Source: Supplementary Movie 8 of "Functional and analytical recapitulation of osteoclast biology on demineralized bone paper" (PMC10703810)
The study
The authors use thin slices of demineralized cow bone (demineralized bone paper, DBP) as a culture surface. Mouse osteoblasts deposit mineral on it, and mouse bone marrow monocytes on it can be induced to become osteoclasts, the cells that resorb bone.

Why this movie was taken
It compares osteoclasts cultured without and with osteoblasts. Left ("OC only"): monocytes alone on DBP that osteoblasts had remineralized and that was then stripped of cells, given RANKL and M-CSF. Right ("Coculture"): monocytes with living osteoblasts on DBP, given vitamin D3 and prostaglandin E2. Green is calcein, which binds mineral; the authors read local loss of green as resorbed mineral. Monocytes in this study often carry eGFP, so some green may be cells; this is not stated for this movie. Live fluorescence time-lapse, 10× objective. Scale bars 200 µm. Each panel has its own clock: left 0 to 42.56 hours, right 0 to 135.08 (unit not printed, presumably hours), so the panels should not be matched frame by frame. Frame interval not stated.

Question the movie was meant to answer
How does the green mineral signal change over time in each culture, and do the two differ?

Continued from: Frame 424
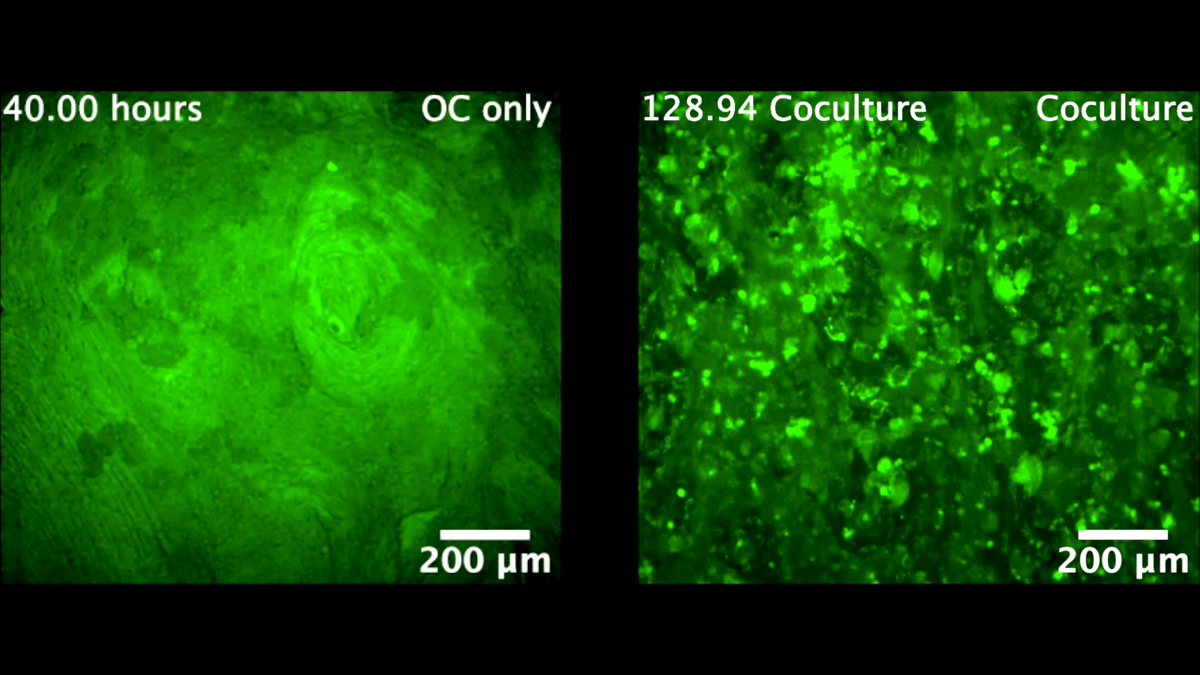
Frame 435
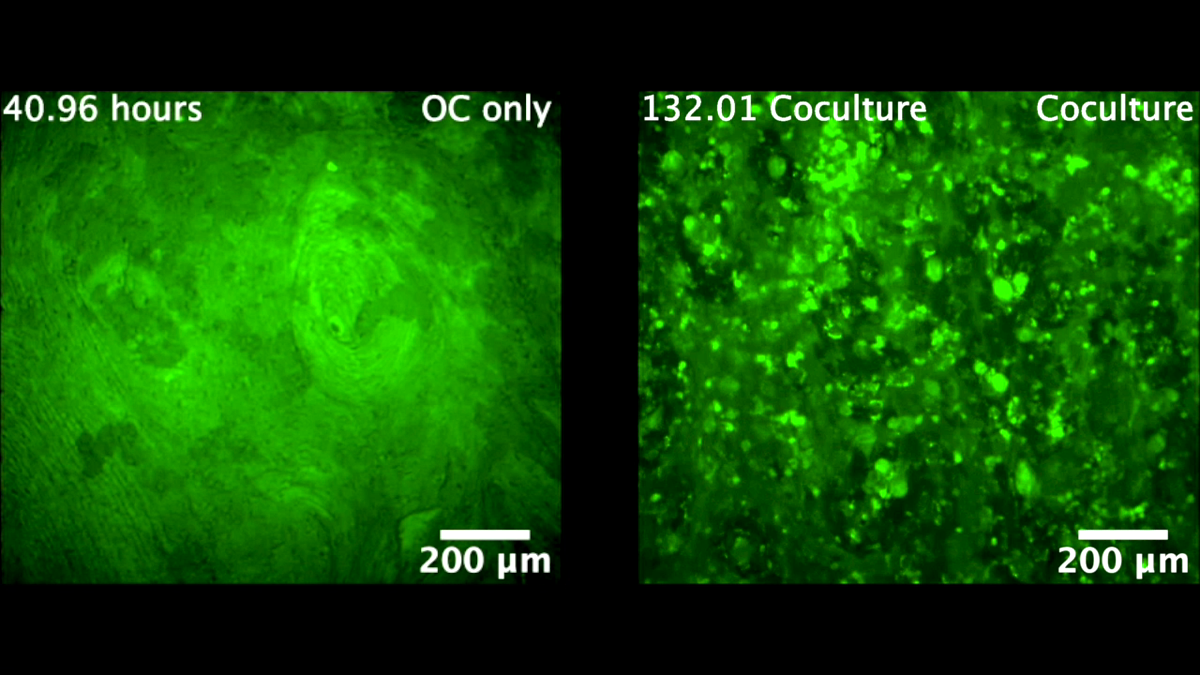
In the coculture, cells come apart again within one step of about three hours, weakening both possible fusions noted last time. The enduring bright pair, which had closed into one lobed mass, is again two distinct rounded bodies, one brighter than the other, so tight contact explains it better than fusion. The broad granular body low in the field becomes smaller and more irregular, and the smooth body near the lower outer side narrows into an elongated oval. The dense mass at the top of the upper column resolves into many small separate bodies, confirming a packed cell cluster, although sharper focus may help.

Bright cells dot the dark patch beside that column, but the ground between them stays at little more than half the brightness it had as intact mineral. Its loss therefore holds through changing cell cover, which favours resorption.

On the OC-only surface, the osteon pit stands out more clearly, but the lamellae sharpen too, so focus is likelier than resorption. The central canal remains intact.

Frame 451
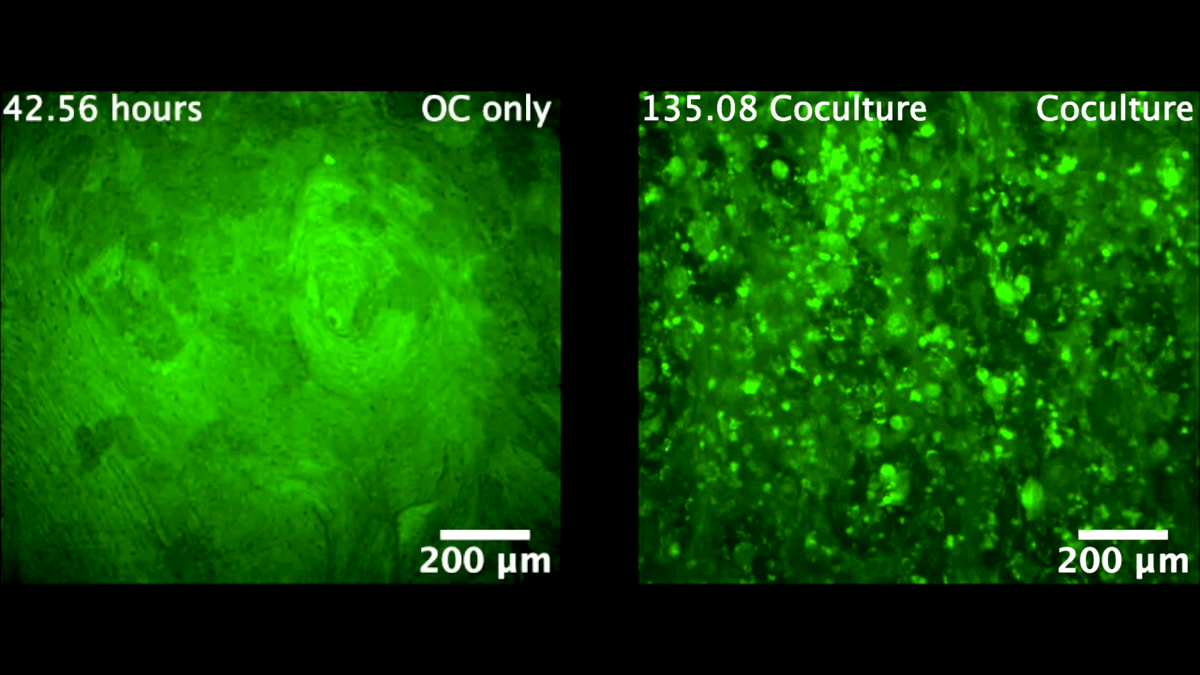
In the coculture, cells keep separating and shifting without settling into a body that can be proved an osteoclast. In this last step of about three hours, the packed column at the top loosens into many separate rounded cells spread further down it. The enduring pair still shows distinct lobes, now with short streaks above it, which may be retraction fibres; lasting contact remains likelier than fusion. The narrow oval low in the field stays in place, while dark ground around the pair persists as cells rearrange.

On the OC-only surface, osteoclasts make no clear advance: the osteon pit looks fainter as the whole field brightens and softens, so focus or exposure is likelier than refilling. The central canal remains intact.

Overall, the OC-only culture loses mineral in lobed pits, about a quarter of the measured area, and then nearly stops by about 27 hours. In the coculture, distinct tracks lengthen slowly over days, at least from about 24 to 80 hours, and one more patch darkens after 100 hours. Cell signal still prevents a full balance of resorption against new mineral.

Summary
Osteoclasts form when monocytes given M-CSF and RANKL fuse. In other systems they seal onto bone and dissolve its mineral with acid. In the OC-only culture, mineral that follows the bone's lamellae is lost in lobed patches. Loss is already measurable by 5 hours, runs at about 0.011 mm² per hour from 5 to 22 hours, and has removed about a quarter of the measured area by 27.5. One pit enters the osteon's outer lamellae at about 16 hours and sends a tongue to the side of the central canal by about 23.5, moving near 30 µm per hour. No further loss is detectable to 42.56 hours. No pit shrinks, although old pits look paler as the field brightens. The osteoclasts themselves are never seen.

In the coculture, osteoblasts should supply the RANKL. Cells cluster, separate and round up throughout 135 hours, but beneath them dark tracks grow in definite directions. The low arc extends from about 24 to 49 hours and the hook from 24 to 52. A trench opens at the inner edge at about 34 hours and lengthens to about 80, at roughly 4–5 µm per hour. The central gap opens after about 55 hours, and a patch beside the upper cell column darkens from about 104 to 126. Cells repeatedly cover and uncover these tracks, which then reappear. Pale, smooth bodies about 40–80 µm across lie at the advancing ends of the arc (about 28–46 hours) and the trench (61–74), where osteoclasts would be, but without nuclei or membranes none is confirmed. Several clusters that looked like fusion products later came apart.

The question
Answered for the pattern and timing, not for the mineral balance. In both cultures calcein signal falls locally while neighbouring mineral stays bright, so both very probably resorb. In the OC-only field this is a burst that ends by about 27 hours; frames from 0 to 27.52 show it, and 31.36 to 42.56 show no more. In the coculture it is slower and lasts for days. It is hard to see in single frames and clear when the passing cells are disregarded over several steps. Whole-field changes are not mineral change: the coculture fades about 30%, resets abruptly at 73.68 and fades again. Old coculture gaps become paler relative to the fading layer, but not clearly brighter in themselves, so refilling is not shown. With different starting surfaces, inducers and clocks, and one field each, the movie cannot show that osteoblasts caused the difference or which culture resorbs more in total.

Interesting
1. OC-only resorption stops while much mineral remains. Another OC-only field of this study also falls to zero loss by about 27 hours, but in a third a trench still lengthens between 18 and 37 hours, so the stop is not universal. Osteoclasts may have died, as the authors report for these single cultures, or run short of precursors; elsewhere, RANKL-stimulated osteoclasts can also split into daughter cells [PMC7938889]. I am confident of the stop, not its cause. Live nuclear and caspase labels, with fresh monocytes added at 27 hours, would test this.

2. The osteon tongue curves with the lamellae and spares the canal rim. On this material, collagen layout is reported to influence whether osteoclasts make trenches or pits [PMC11235081]. This is one pit, so confidence is low. Many pit paths could be compared with lamellar direction by second-harmonic imaging, using unpatterned mineral as a control.

3. The coculture trench advances at a speed near the 2–4 µm per hour reported for human osteoclasts digging trenches in bone slices [PMC5482982], while the OC-only tongue moves several times faster. A thin mineral layer, more cells at the front, or restraint by osteoblasts could each explain this. I am fairly confident of the speeds, not of the reason. Labelling osteoclasts and osteoblasts in separate colours with far-red mineral, on the same surface with both inducers, would test it.

